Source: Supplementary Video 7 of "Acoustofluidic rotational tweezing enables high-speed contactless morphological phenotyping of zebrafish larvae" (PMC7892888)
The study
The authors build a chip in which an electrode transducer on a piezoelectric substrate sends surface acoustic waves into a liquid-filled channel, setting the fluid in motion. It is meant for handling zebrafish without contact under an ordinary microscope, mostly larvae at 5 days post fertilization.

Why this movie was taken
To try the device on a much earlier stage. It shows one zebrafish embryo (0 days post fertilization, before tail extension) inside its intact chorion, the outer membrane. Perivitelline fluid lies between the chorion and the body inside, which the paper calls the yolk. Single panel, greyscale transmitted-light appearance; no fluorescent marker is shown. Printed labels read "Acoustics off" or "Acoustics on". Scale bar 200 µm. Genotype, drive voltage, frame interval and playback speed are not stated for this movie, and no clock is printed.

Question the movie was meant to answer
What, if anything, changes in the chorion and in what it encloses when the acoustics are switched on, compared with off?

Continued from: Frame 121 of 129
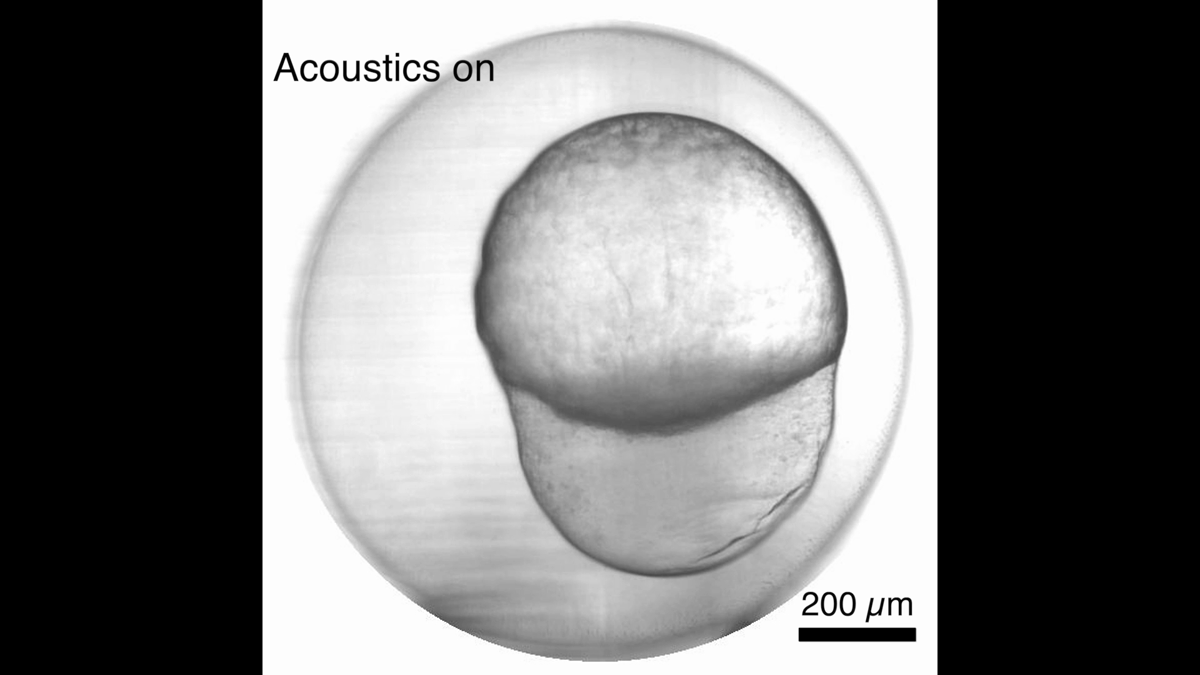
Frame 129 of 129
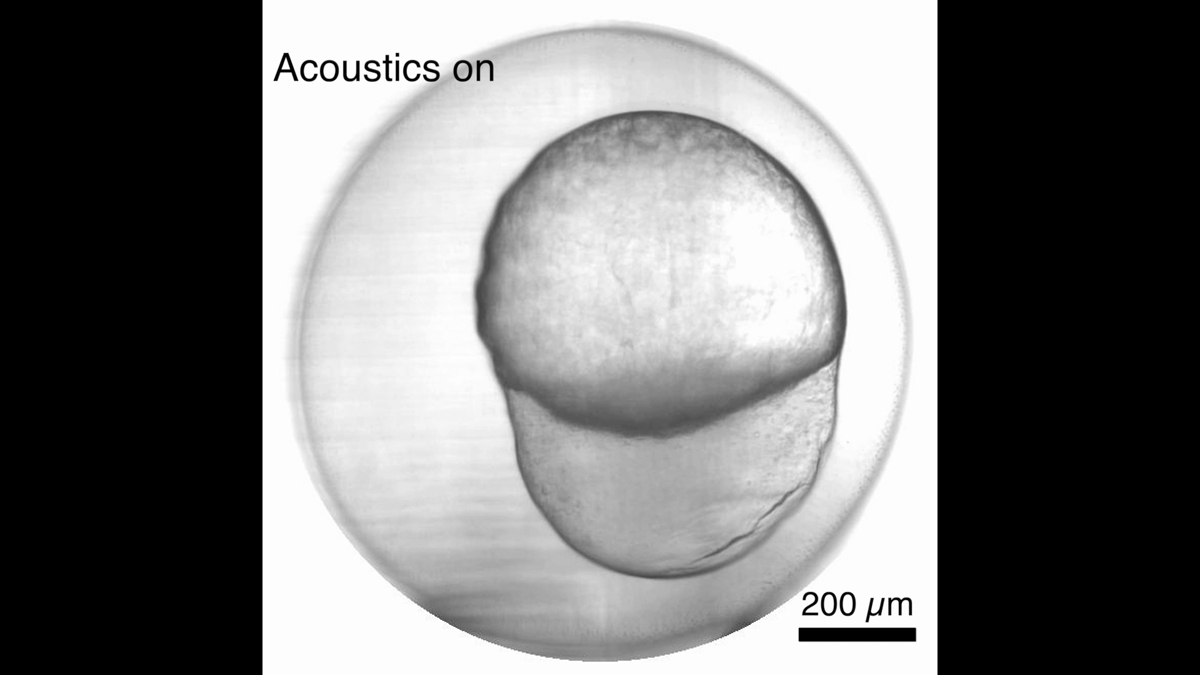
The body is still turning within a chorion whose rim stays fixed, but only just: cap granules move at about 0.5° per frame, a turn of roughly 4° over this last interval and several times slower than mid-movie. Granules still edge inward from one flank of the blastodisc, so some torque probably persists to the last frame. Both upright yolk creases now hold almost still, as expected of marks near the axis of a body that has nearly stopped. The acoustics are still labelled on, so the slowing cannot be put down to switch-off.

The lobed yolk flank keeps its lobes while the opposite flank stays smooth, and the body lengthens by another 5 µm or so along its animal–vegetal axis. Mild deformation of the yolk therefore looks likelier than irregularities merely turning into profile. The line near the animal pole persists as a nearly continuous, dark fold in the same place, and the cap's flank beside it is slightly kinked. No deep cleft forms, so cleavage is still unproven.

Neither yolk nor cytoplasm leaks. Acoustically driven perivitelline flow remains the likeliest source of torque, but it is unseen, and without a final acoustics-off period the movie cannot show whether turning would stop.

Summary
The body of this embryo, the yolk with its clear blastodisc, is free inside a chorion about 1 mm wide, separated from it by perivitelline fluid. It has no muscle, so any turning must come from outside or from its own cytoplasm. The acoustics-off stretch (frames 1–41) is one held picture. From frame 43 the body rolls mainly about its animal–vegetal axis: blastodisc granules and vegetal texture cross the near surface while yolk creases move in opposite directions on either side of the axis. The turn runs at roughly 2° per frame early and 2.5–3° per frame at about frames 78–97, then falls to about 0.5° by frames 121–129, adding up to nearly half a turn. The yolk–cap boundary tilted about 6° and the cap's tip swung about 45 µm, nearly all by frame 97, while the chorion's rim stayed put. Acoustically driven perivitelline flow probably supplies the torque, but it is unseen. A jagged line appeared near the animal pole from about frame 78, and one yolk flank became lobed from about frame 105 on. Nothing leaked. Without a clock, no speed in time can be given.

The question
Partly answered. With the acoustics on, the enclosed body rolls through nearly half a turn while the chorion shows no clear motion; frames 60, 78, 90 and 97 show granules entering from one flank of the blastodisc and crossing it. The chorion's stillness rests on unmoved rim texture, which might not all lie on the chorion. The comparison with off is weak: because the off period is a held picture and no later off period follows, the movie does not show that the body was at rest without sound. It also slows while the acoustics are still labelled on. One embryo, with no visible flow, cannot exclude gravity or ooplasmic streaming as contributors, though a coordinated turn of yolk and cap makes streaming an unlikely main cause.

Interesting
1. The jagged line near the animal pole is absent at frame 60, faint at 78 and dark by 129, yet from frame 80 it stays within about 5 µm of one place while granules sweep past. A fold or cleavage furrow carried by the body should have moved. A fold held by local stress as the cortex turns fits better; a furrow or irregular pseudocleavage growing late, once turning slowed, remains possible. Confidence is moderate that it is not carried, low for its cause. Follow the egg to later stages with nuclear and membrane labels, beside unexposed siblings.

2. One yolk flank becomes uneven by about frame 105 and clearly lobed by 121–129, while the opposite flank stays smooth throughout. With nearly half a turn completed, existing bumps should probably have shown on that opposite flank earlier, so stress deforming the yolk cortex is likelier; confidence is moderate. The body also lengthens by about 20 µm between frames 97 and 129, though a tip in depth could contribute. Turn the egg a full circle, switch off and see whether the lobes relax; score survival.

3. The roll slows several-fold after about frame 100 with the acoustics still on, over the same frames in which the lobes grow. Weaker drive, resistance from the changed shape, or an unstated change in frame interval could each explain it. Yolk creases never stray more than about 50 µm from the axis, so they may be deep cytoplasmic channels between yolk globules. A timed recording with tracer beads in the perivitelline fluid, and real off periods before and after, would separate these.

